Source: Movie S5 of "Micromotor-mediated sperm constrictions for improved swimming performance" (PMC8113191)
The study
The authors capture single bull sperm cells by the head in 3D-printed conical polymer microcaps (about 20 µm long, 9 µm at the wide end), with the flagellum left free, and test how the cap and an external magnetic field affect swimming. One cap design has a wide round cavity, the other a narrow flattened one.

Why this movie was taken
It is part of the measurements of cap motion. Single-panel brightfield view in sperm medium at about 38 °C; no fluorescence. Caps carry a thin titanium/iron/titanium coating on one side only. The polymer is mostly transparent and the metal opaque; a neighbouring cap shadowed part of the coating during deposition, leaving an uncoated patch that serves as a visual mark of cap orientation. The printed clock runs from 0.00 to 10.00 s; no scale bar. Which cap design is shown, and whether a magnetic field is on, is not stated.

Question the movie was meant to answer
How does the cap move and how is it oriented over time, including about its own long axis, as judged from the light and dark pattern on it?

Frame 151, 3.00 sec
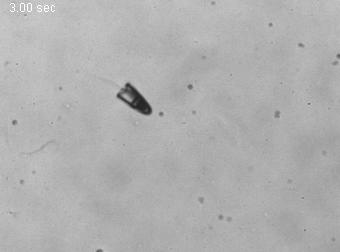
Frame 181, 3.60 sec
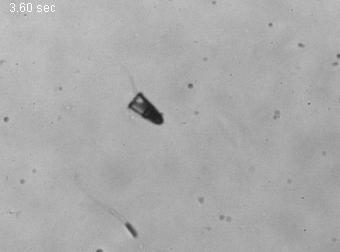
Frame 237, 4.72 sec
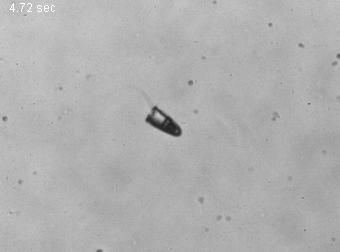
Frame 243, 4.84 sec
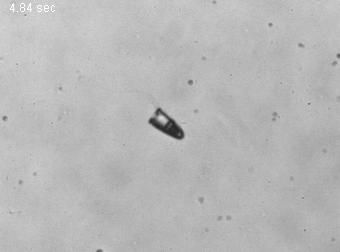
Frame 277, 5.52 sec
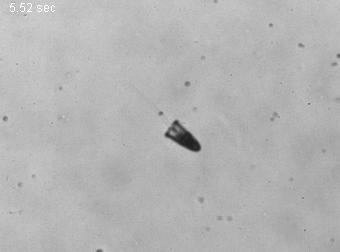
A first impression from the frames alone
Tail pumps fluid rearward while the cap hardly advances, like a briefly tethered swimmer. Seen: cap progress falls to a few µm or less over 4.28-4.72 s. In the close-ups a small particle beside the tail shifts about 10 µm rearward between 4.28 and 4.56 s (roughly 35-40 µm/s if the cap is 20 µm long). In the earlier slow stretch (0.96-1.32 s) another particle near the tail went back about 9 µm while the cap gained 3.5 µm. Established: at low Reynolds number a force-free swimmer should move whenever its tail makes net thrust, and a held swimmer acts as a pump. Inference: in the slow phases the motor is intact but the cap is held or dragged more, perhaps by a nearby surface. Alternatively, the particles were simply swept by the tail at close range. There are only two events, and particle identity was matched across sparse sheets.

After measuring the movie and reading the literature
Capped sperm slows with its cap's turn
A sperm carrying a plastic cap slowed markedly once in each of the three cap turns filmed, almost stopping in one, while its tail kept beating; the backward-drifting speck taken as a sign of pumping was partly overlain by the tail, and similar specks also drifted back while the cap swam fast.

Untested first: cap height, wall contact and far-field flow could not be measured, and there is one cap and three turns, so no cause is shown.

A bull sperm with its head in a plastic cap swims at about 15-17 um/s and nearly stops once, around 4.58 s. The first reader saw a speck beside the tail go backward and proposed a briefly held swimmer pumping fluid.

The stall is real: 2.5 um gained over frames 215-237, with tip, rim and centroid agreeing. The tail does not pause: the cap wiggles at 8.7-9.0 Hz in three slow windows and 8.6-9.0 Hz in three fast ones.

The speck is real, 11.6 um back in 0.48 s, but weak evidence for pumping. It jumps from 23 to 43 um/s where the flagellum overlies it. The earlier speck was already going back at 18-19 um/s while the cap swam fast. One measurement favours the pump: even before the overlap, 23 um/s slightly exceeds the largest fast-phase value, 19, from five tracks. One slow-phase track cannot settle it.

What the first reader missed is a rhythm. The cap turns every 3.0-3.1 s, and in three of three turns there is one deep slowing, at measured roll phases 0.31, 0.48 and 0.37, with weaker ones near 0. Speed fits best at a 3.1 s period, and the relation survives removal of the near-halt. But it weakens to p = 0.09 (measured phase) or 0.05 (fixed period) when shuffled in 1.5 s blocks, and a phase-randomised test gave 0.98 with measured phase, 0.002 with fixed period. I therefore call it likely, not proven. In Movie S1, four of four panels show milder change at the roll period, none nearly halts, and only two cover more than two turns.

Projected cap length is the same in stall and fast phase, so strong tilt is excluded. A bead lay under the cap at one of three deep slowings and may have deepened that one. The cap's posts and one-sided coat make drag on a surface plausible, but that is inference.

The paper shows rolling and average speeds, and a speed trace with dips for another motor, without relating speed to roll phase; its symmetric-cap model gives rolling almost no effect. Orientation-dependent progress at beat rate is known in free mouse sperm (PMC4354980). The pump reading is not supported; the rhythm is a modest new case of a known kind.

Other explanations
1. Briefly held swimmer as pump (original). For: beat continues in the near-halt; the only slow-phase near-tail track is faster (19, 23, 43; median 23 um/s, 1 track, 3 windows) than fast-phase ones (median 9.5, up to 19; 5 tracks, 21 windows), and 23 exceeds 19 even without the overlap window. This counts for the rival and is not refuted by one track. Farther back, slow median 10 (5 windows) against 6 (1 window), same speck: no power. Against: overlap with the tail at the fastest step; the earlier particle as fast before slowing; another speck fell from 17 to 2 um/s as the cap fell from 14.6 to 6.6, though also farther off. 0.25.
2. Motor pause. Against: frequency and wiggle unchanged; wiggle slightly smaller in slow windows, 0.19-0.20 against 0.20-0.24 um. <0.05.
3. Catching on a stuck bead. For: one lies under the cap at the deepest stall, 1 of 3 deep slowings. Against: none at 1.24 or 7.5 s; bead moved no more than about 0.3 px. For the 4.58 s depth: 0.25.
4. Vertical travel. Large tilt excluded: length 37.1 px in stall and fast phase, sharpness 0.177 against 0.182. Untilted height drift not excluded: 0.1.
5. Chance rhythm over three turns: 0.2-0.25.
6. Segmentation bias: tip, rim and centroid agree, <0.03.

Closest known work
Nearest opened: PMC8113191 (source): caps, rolling, average speeds, one speed trace with dips; left as new only momentary speed set against cap roll phase. PMC4354980 (opened by passages): free mouse sperm alternate retrograde and forward progress with head orientation, timed by rolling at the beat rate, and some tether transiently; same idea of orientation-dependent progress, but at beat rate and no cap. What is left: a slow (3 s) cap-roll rhythm in one capped bull sperm. Abstract only, not opened: PMC6023239 (mouse sperm rolling in 3D), PMC8159377 (tethered mouse sperm energetics), PMC6094362 (swimmer hydrodynamics). That a held swimmer pumps fluid is established knowledge.

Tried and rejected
Circular-shift test of speed against roll gave 0.93 and phase-randomised surrogates 0.98 with measured phase: both keep the trace's own rhythm, so they test little about period match, but neither supports the claim and both are reported. Block shuffle at 1.5 s: 0.094 and 0.047. Speed against mean cap brightness 0.06 and yaw size 0.14: no relation. Yaw spectra in short windows were noisy (25 and 3 Hz), so lateral wiggle was used. Far-field fit and cap height: not possible. Shift of the stuck bead: none beyond scatter. A speck that stays put in the wake (track 113) was excluded from the flow comparison as stuck, judged by eye from its track.

